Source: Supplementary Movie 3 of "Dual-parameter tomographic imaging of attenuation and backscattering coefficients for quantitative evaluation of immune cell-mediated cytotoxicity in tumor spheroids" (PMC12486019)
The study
The authors grow spheroids of BT474 cells, a HER2-positive human breast cancer line, expose them to a drug or to T cells, and assess the response with label-free optical coherence tomography alongside fluorescence imaging.

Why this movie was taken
It is a fluorescence time-lapse accompanying the label-free measurements. A BT474 spheroid (seeded at 500 cells per well) is filmed with HER2-targeted CAR T cells added; mock T cells are the control in the study. T cells are labelled green; propidium iodide (PI, red) in the medium stains dead or dying cells; grey is transmitted light. Live imaging at 37 °C, 5% CO2, one image every 10 min. The printed clock reads 0 h in the first frame and about 13 h 50 min in the last. Scale bar 100 µm. The file may join several passes or channel views of the recording, so the clock may restart; this is not stated. The T cell dose (2,000 or 8,000 per well) is not given for this movie.

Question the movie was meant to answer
Where are the T cells relative to the spheroid over time, and does PI signal appear, when and where?

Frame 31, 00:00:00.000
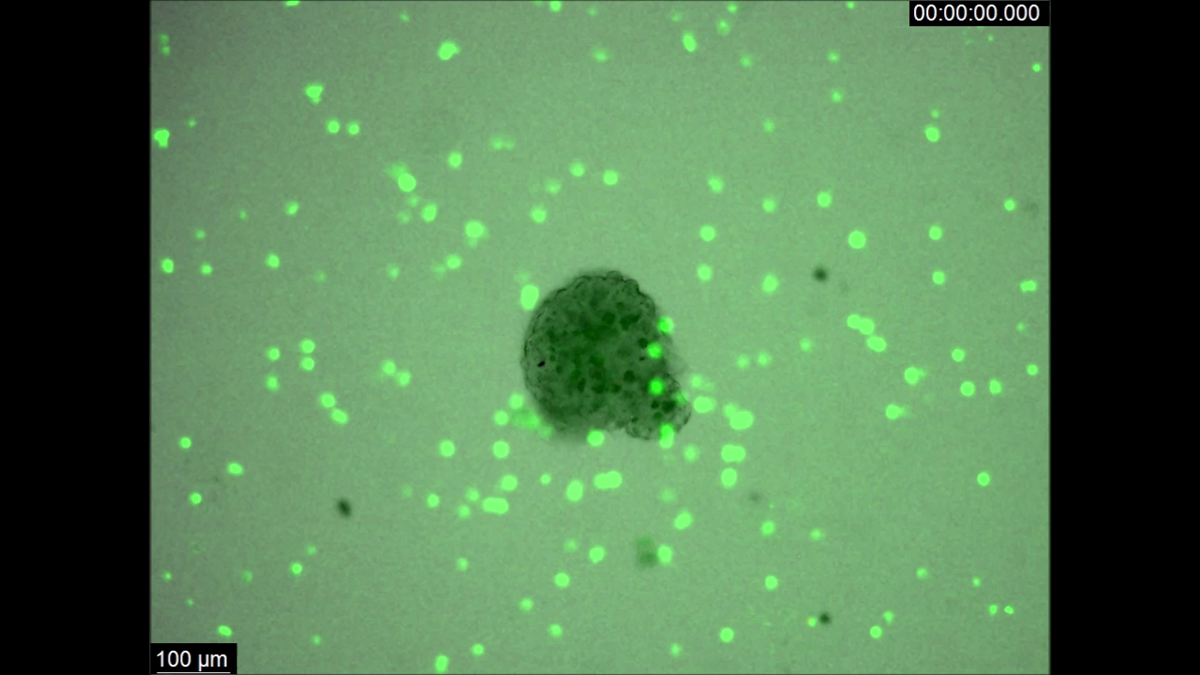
The BT474 spheroid is a compact ball of HER2-rich breast cancer cells, about 230 µm across, surrounded by labelled CAR T cells that must reach it before they can kill. From other work, CAR binding to HER2 triggers T cell signalling without MHC recognition. The T cell then forms a synapse and releases perforin and granzymes, with Fas ligand as a second route on some solid tumour lines (PMC10837176), and these drive the target into death. PI enters and binds nucleic acids only once the plasma membrane fails, so it reports a late step and should lag behind contact. A tightly packed spheroid also makes its outer cells the first accessible targets. The experiment asks whether T cells gather on this surface, and whether death follows there.

At time zero the tumour looks intact: its margin is smooth and continuous, with closely joined cells and a smaller lobe bulging from one side. It shows no clear PI signal. Most T cells are still scattered, rounded singles or pairs, as expected of recently added cells. They are somewhat denser beside the lobed side, probably through settling, though early attraction cannot be excluded. A few touch the margin or overlap the lobed flank; in this projection, overlap cannot distinguish cells on the surface from cells inside. One frame cannot show whether any contact is a productive synapse.

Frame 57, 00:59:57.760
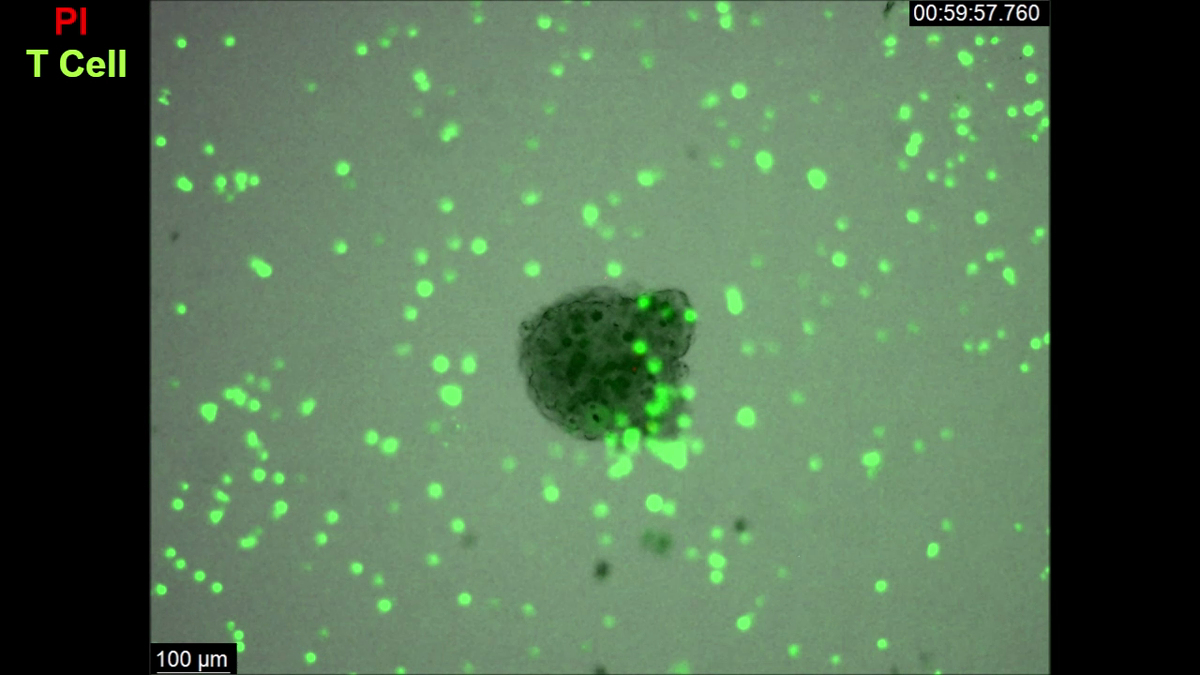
CAR T cells are now engaging the tumour: over this hour, scattered singles near one flank became a crowd against the margin, with merged clumps just outside it and more T cells overlapping the edge. The spheroid, apparently unanchored, also turned by roughly a quarter turn, carrying its lobe and a dark surface speck around together. Several T cells over the lobe appear to travel with it, which favours attachment over chance overlap, though their depth remains unknown.

The gathering is one-sided; the opposite margin stays nearly bare. HER2 adhesion probably captures cells that arrive, and activated T cells may then stick to one another through LFA-1 and ICAM-1, as known from other work. Fluid drift could also deliver cells unevenly, since free T cells are extensively rearranged and the spheroid itself turns.

PI shows at most a few faint specks, so widespread membrane failure has not begun. Contact clearly precedes any substantial killing, and the altered outline may largely reflect rotation.

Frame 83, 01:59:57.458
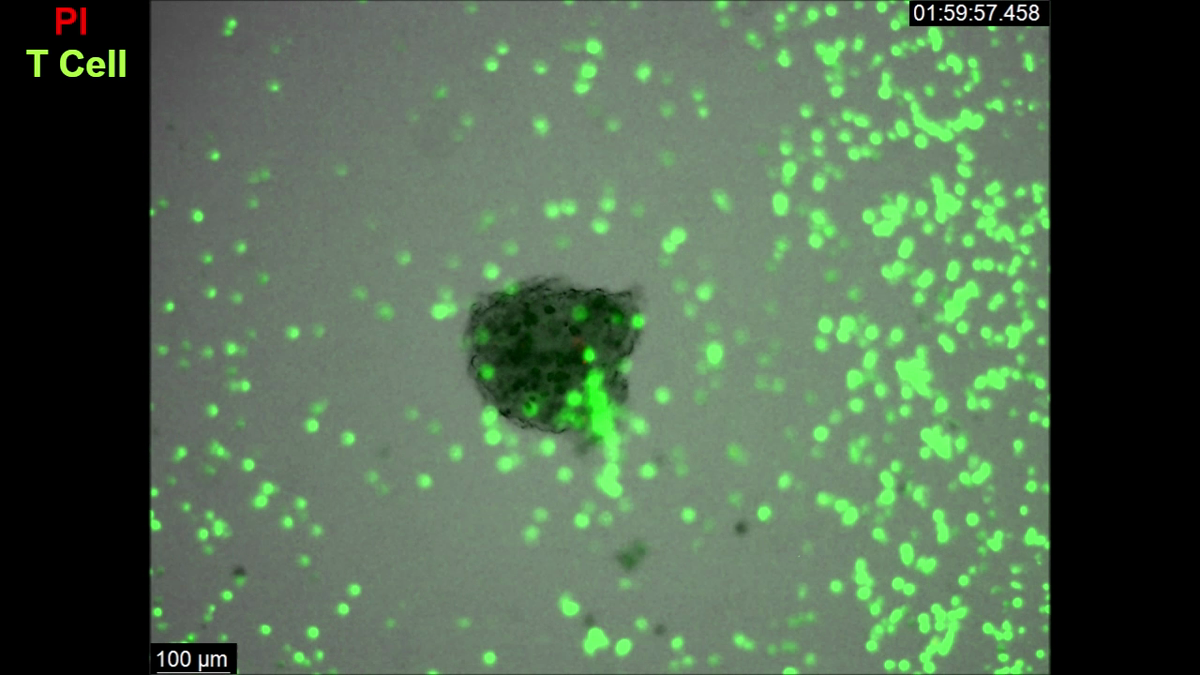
The CAR T cells are consolidating on the tumour: the loose crowd on its flank first merges into a compact cluster over the spheroid, then is drawn into a strand running from the tumour surface into the medium. Cells at its base stay with the spheroid as it shifts sideways late in the hour, consistent with adhesion. Further T cells trailing behind are probably held by T cell-T cell contacts, though flow could be stretching the chain. A few T cells now also sit on the formerly bare side, so engagement is spreading.

Meanwhile a dense population of T cells advances from one side but has not reached the spheroid. Its coherent front, and the spheroid's later shift in the same direction, favour settling or fluid drift over chemotaxis. It enlarges the nearby supply of killers.

A tiny PI speck and a very faint patch beside it persist near the inner end of the cluster and move with the spheroid, perhaps one or two dead cells. Neither spreads much, so T cell accumulation still clearly outpaces detectable membrane failure.

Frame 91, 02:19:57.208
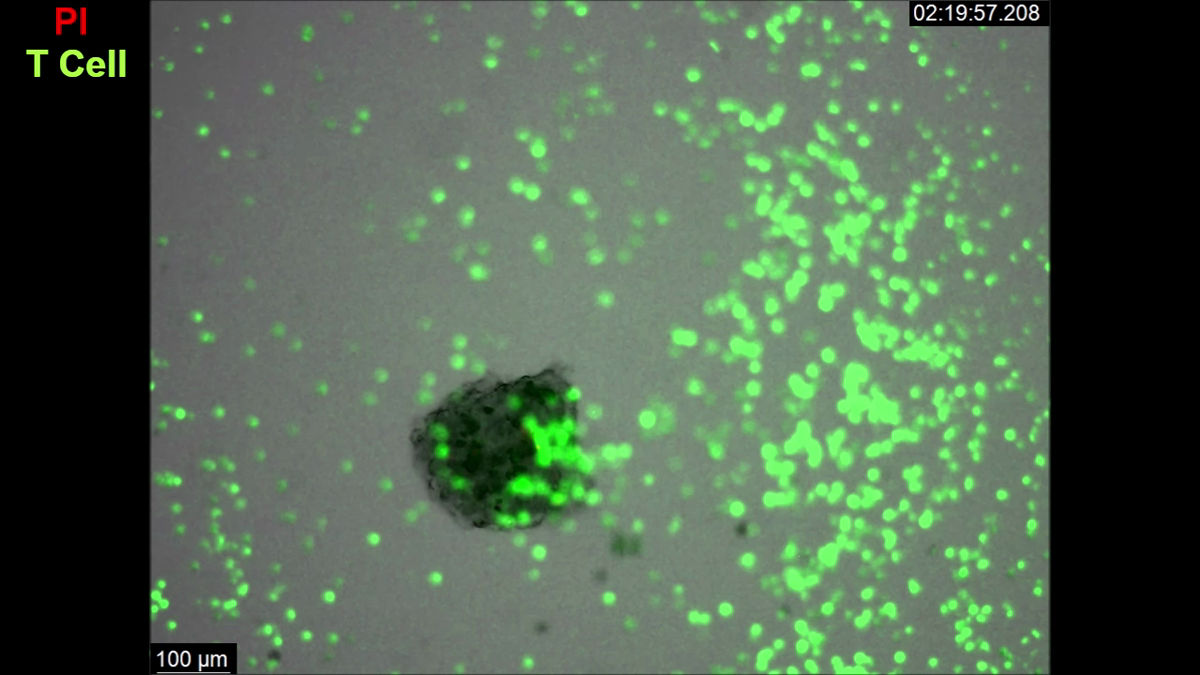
The CAR T cells are shifting from a trailing chain to a broader hold on the tumour. Within ten minutes the strand shortens into a lumpy cluster over the flank, with detached clumps just outside it. By the end of the interval, several clumps cover more of that flank. Some chain cells were probably pulled or crawled onto the surface while others broke away, so the chain's T cell-T cell contacts were loose and short-lived; individual cells cannot be followed across ten-minute gaps.

The spheroid then moves by over half its diameter and turns somewhat, while debris nearby barely moves, which rules out simple stage drift. The main cluster goes with it, supporting firm adhesion, and now faces the incoming T cell population. That reorientation is probably passive. The dense population comes closer but has still not engulfed the tumour.

The faint PI patch and speck, now at the cluster's edge, look somewhat stronger by the end, and another faint site appears among the clumps nearby. The turn could have exposed some of this. Even beneath dense contact, widespread membrane failure is not detectable, consistent with the expected lag.

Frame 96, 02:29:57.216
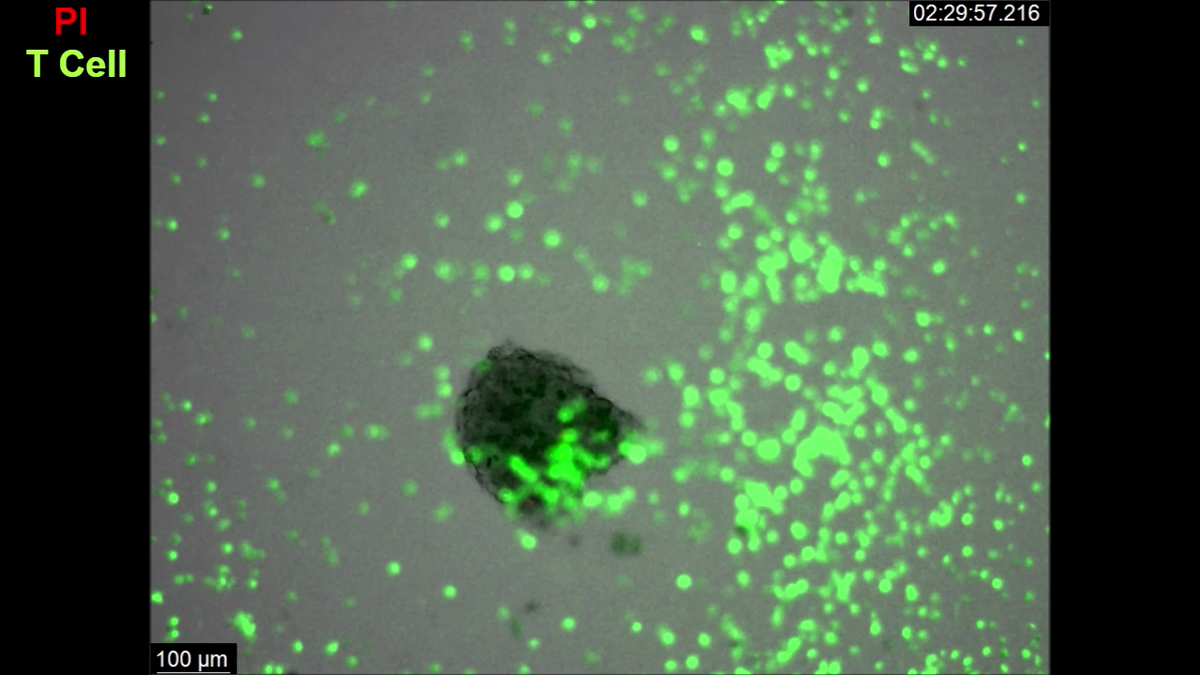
The bound CAR T cells remain attached as the tumour turns by roughly a sixth of a turn. The main cluster, the band beside it, the PI speck and the pointed corner of the spheroid all rotate together, so the newly tapered outline is mostly the same corner seen in a new orientation, not deformation by killing. Keeping this arrangement through the turn strengthens the case for firm adhesion, probably through CAR-HER2 contacts and integrins, although it does not demonstrate productive synapses.

The spheroid also moves toward the dense T cell population while nearby debris stays put. This narrows the gap, and T cells at the pointed corner now extend toward the loose leading cells. More T cells touch the formerly sparse margin, but two earlier occupants there are no longer clear, perhaps hidden by tilt or detached.

PI still marks the speck by the cluster, with possibly a second very faint one near the T cell-covered margin. Neither indicates widespread membrane failure.

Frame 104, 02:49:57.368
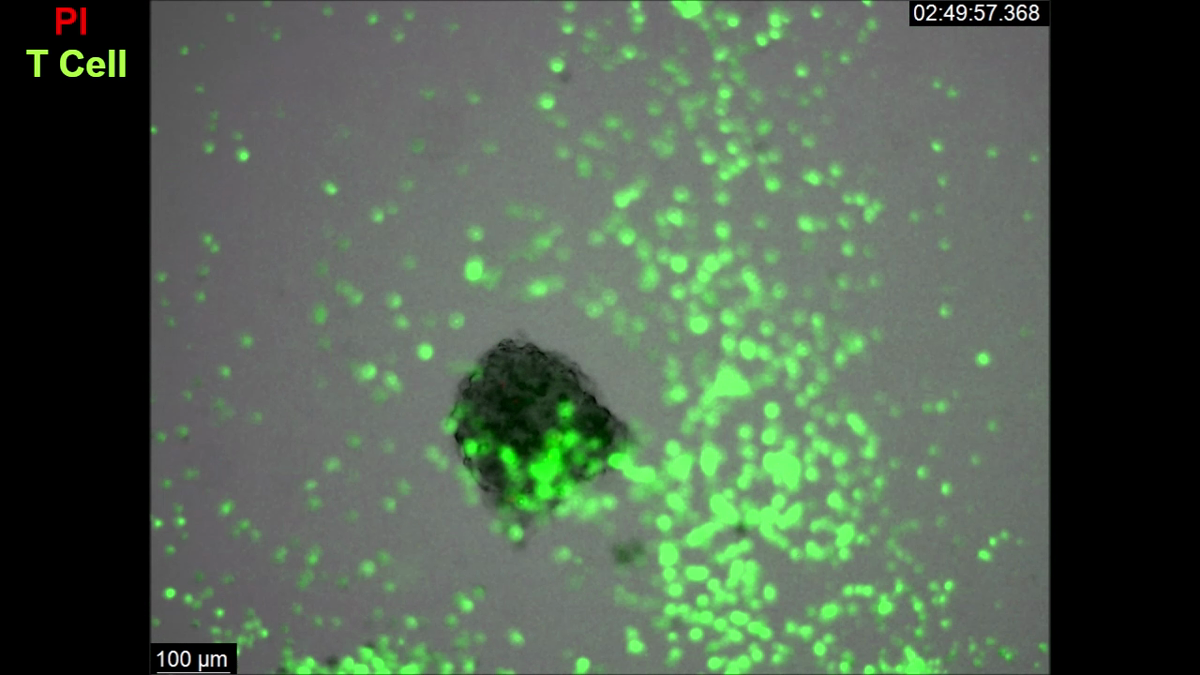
The dense CAR T cell population has now reached the tumour: two or three T cells at its pointed corner form a short bridge to the loose leading cells, although most of the tumour is still not enclosed. The front gains only tens of micrometres, while the trailing side draws in much further, so the population narrows as it comes. Another crowd appears at the edge of the field below the tumour. Nearby debris barely moves, so the T cells themselves are moving. Coordinated motion fits settling or fluid convergence, probably down a curved well floor, better than chemotaxis, though crawling could contribute.

The spheroid shifts slightly away, then partly back, with almost no rotation. Its bound cluster keeps its place, but its finer streaks become rounder clumps, suggesting local rearrangement or a focus change. Several T cells remain on the opposite margin.

PI shows no clear increase, and the tumour margin remains intact. Contact and supply are growing, but detectable membrane failure has not followed.

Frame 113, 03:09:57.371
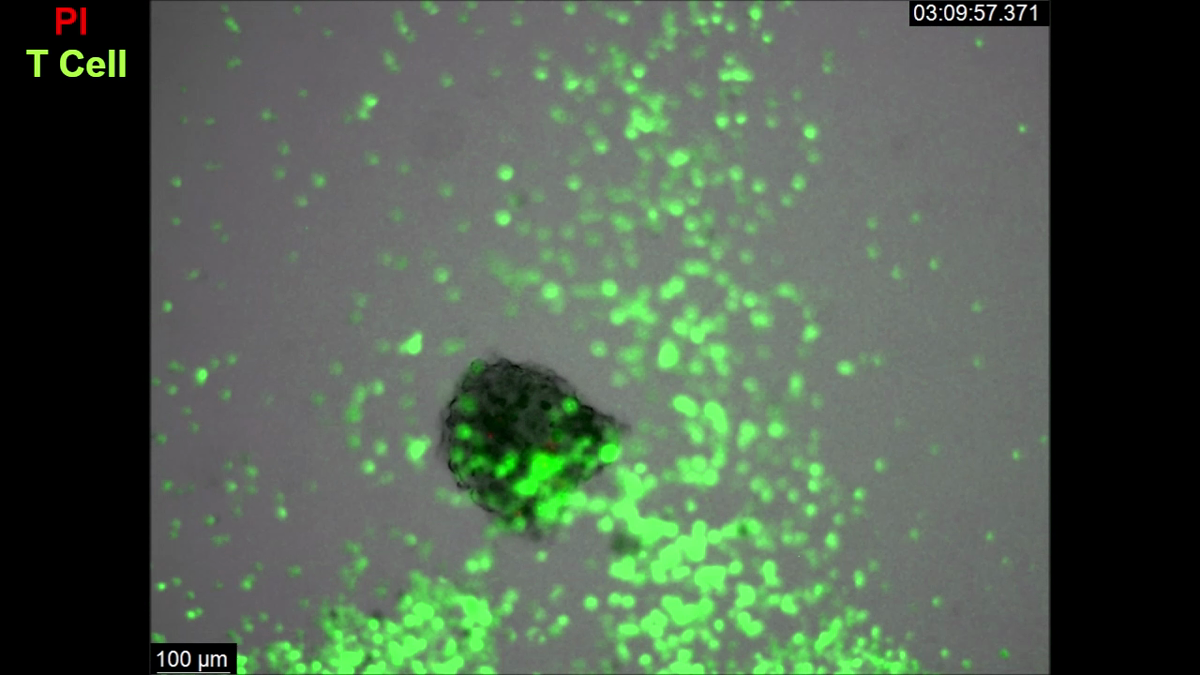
Membrane failure at a few sites in the tumour becomes easier to see while its supply of CAR T cells keeps growing. PI strengthens in the patch beside the main T cell cluster, and a distinct tiny speck emerges over the sparsely occupied side. The patch and a spot near the T cell-covered lower margin were already faintly present, so only part of this can be new. The rise could mean the first few cells killed, after the expected lag, or cells already dying in culture. It is clearest only at the end of the interval, and a slight turn or rearranging T cells could have uncovered older signal. PI cannot tell a dead tumour cell from a dead T cell here.

The thin bridge first shortens to a rounded T cell at the pointed corner, then a broader band of T cells links the cluster's flank to the dense population. The second crowd advances nearly 100 µm toward the tumour without reaching it. Two populations converging from different sides, past nearly stationary debris, strengthen the case for settling or fluid convergence, though crawling could contribute. The spheroid stays compact, so any death is still local.

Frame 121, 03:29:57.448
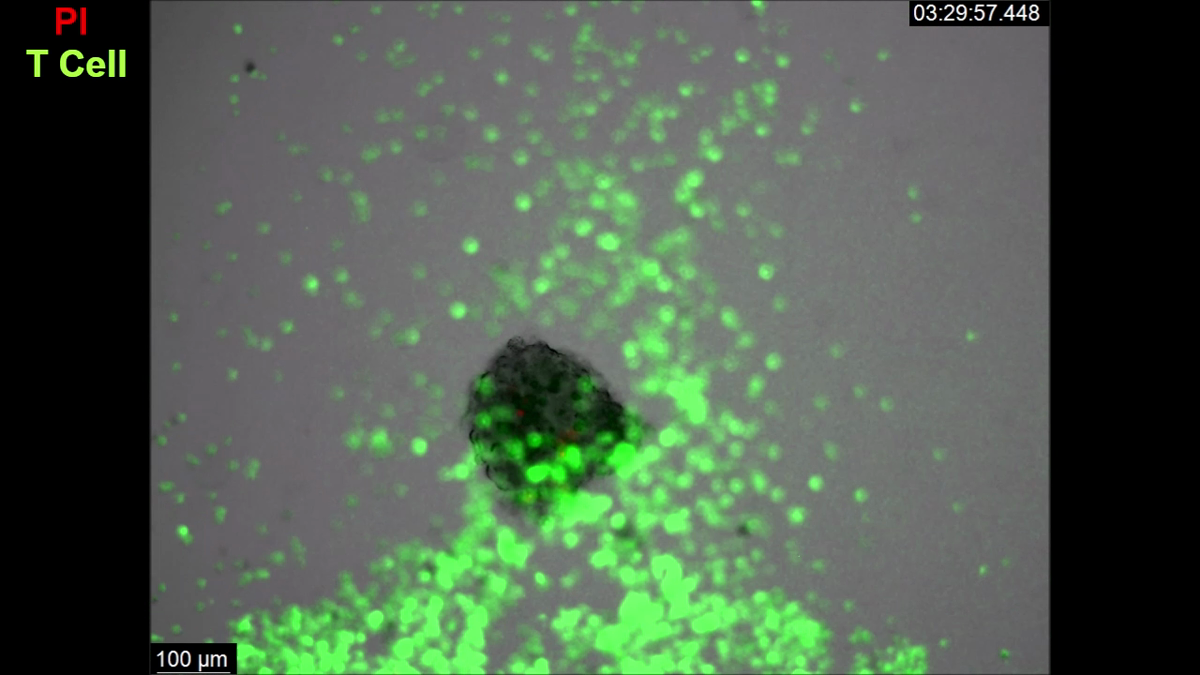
The second CAR T cell crowd has now reached the tumour. Its leading cells touch the lower margin within ten minutes, and by the end a broad band joins that flank while the earlier population packs around the pointed corner. The lower half of the spheroid is now flanked from both sides, but its upper margin stays nearly bare, so engagement remains strongly one-sided. The spheroid moves only about 40 µm while the crowd sweeps in, again favouring collective settling or convergent flow. The bound cluster breaks from streaks into rounder clumps, through cell rearrangement or slight tilt.

PI persists beside the cluster, at the bare-side speck and near the lower margin, all broadly keeping their places on the spheroid. That makes real, localized membrane failure more likely than a passing focus effect. Some PI now overlaps T cell signal, which could mean a T cell lying over a dead tumour cell or a dying T cell. The tumour remains compact, so death is still sparse despite growing contact.

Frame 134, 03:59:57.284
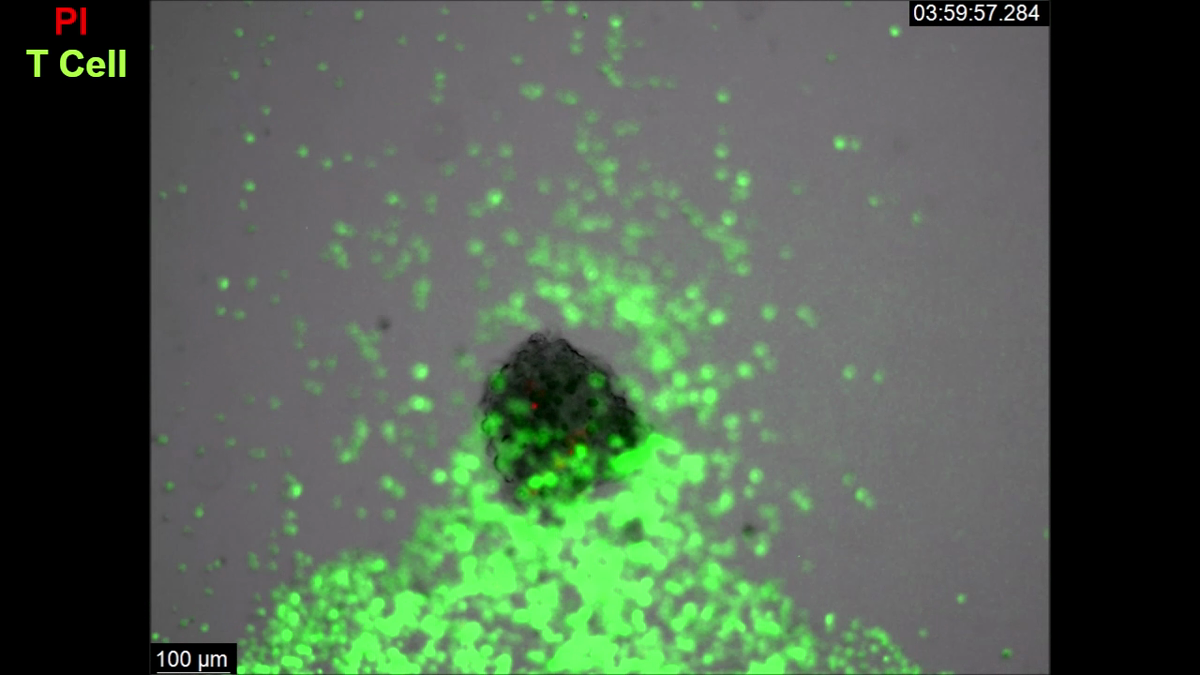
The CAR T cells are packing into a near-continuous mass against the tumour's lower half. Gaps in the second crowd fill within twenty minutes, and the T cells at the pointed corner thicken into a dense wedge joined to it. From the opposite side, looser T cells descend into an arc close to the upper margin but mostly not touching it, so contact remains one-sided. What appears to be one dark, unlabelled particle travels over 300 µm toward the tumour alongside these T cells, slowing as it approaches, while debris beside the spheroid barely moves. Unlike chemotaxis, passive settling down a curved well floor would carry an inert particle too, so it probably drives much of this gathering.

The spheroid shifts only some 20-30 µm, with T cells over it roughly keeping their places. PI persists at the same few sites, and the bare-side speck looks somewhat clearer, but no wider spread is evident. Abundant contact has still not produced widespread membrane failure.

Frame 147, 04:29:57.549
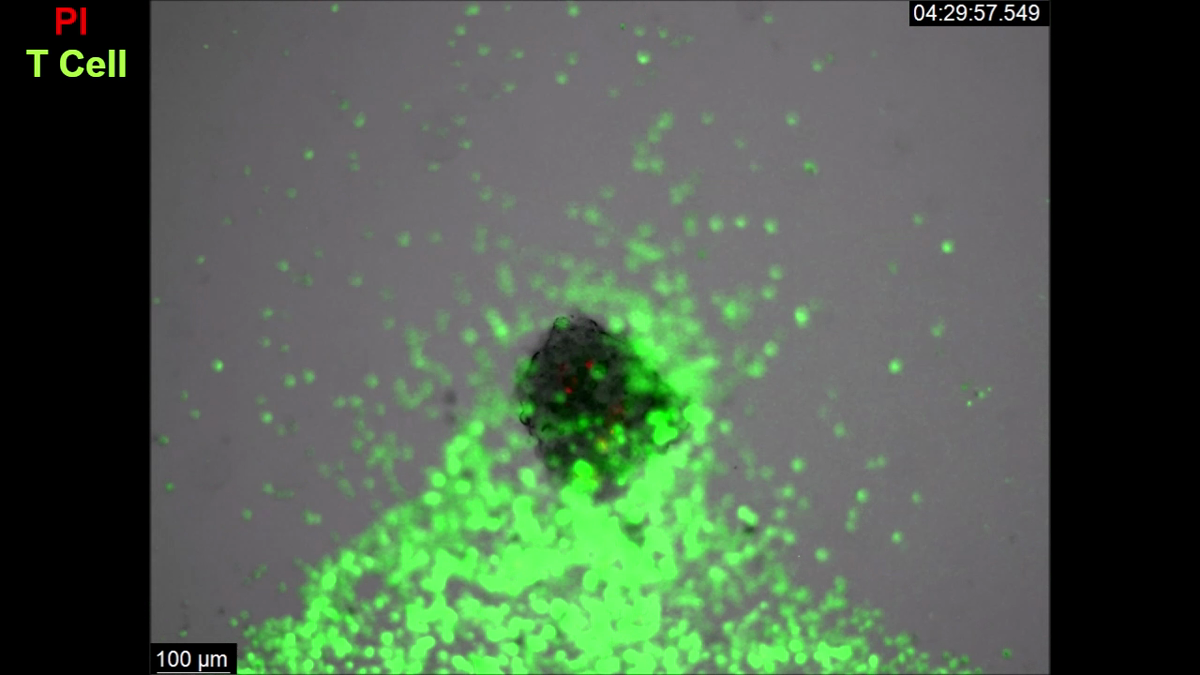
The tumour is gaining a small amount of localized membrane failure, and CAR T cells are closing around more of its surface. Within ten minutes a second distinct PI speck appears in the T cell-poor upper half, close to a T cell overlying the tumour. It persists and turns with the spheroid, joined by a fainter spot nearby. These probably mark a few dead cells; the T cell's proximity fits local killing, but spontaneous death, or exposure of already dead cells by tilt, remains possible.  The older PI patch near the T cell cluster persists without clear spread.

The spheroid turns one way, then back, finally shifting about 55 µm toward its pointed-corner side. T cells from the overhead arc now pack along that flank and join the lower mass, while the opposite margin stays sparse. A dark particle again approaches alongside the T cells, supporting passive convergence. The compact tumour shows no large-scale breakup, so engagement still far exceeds detectable death.

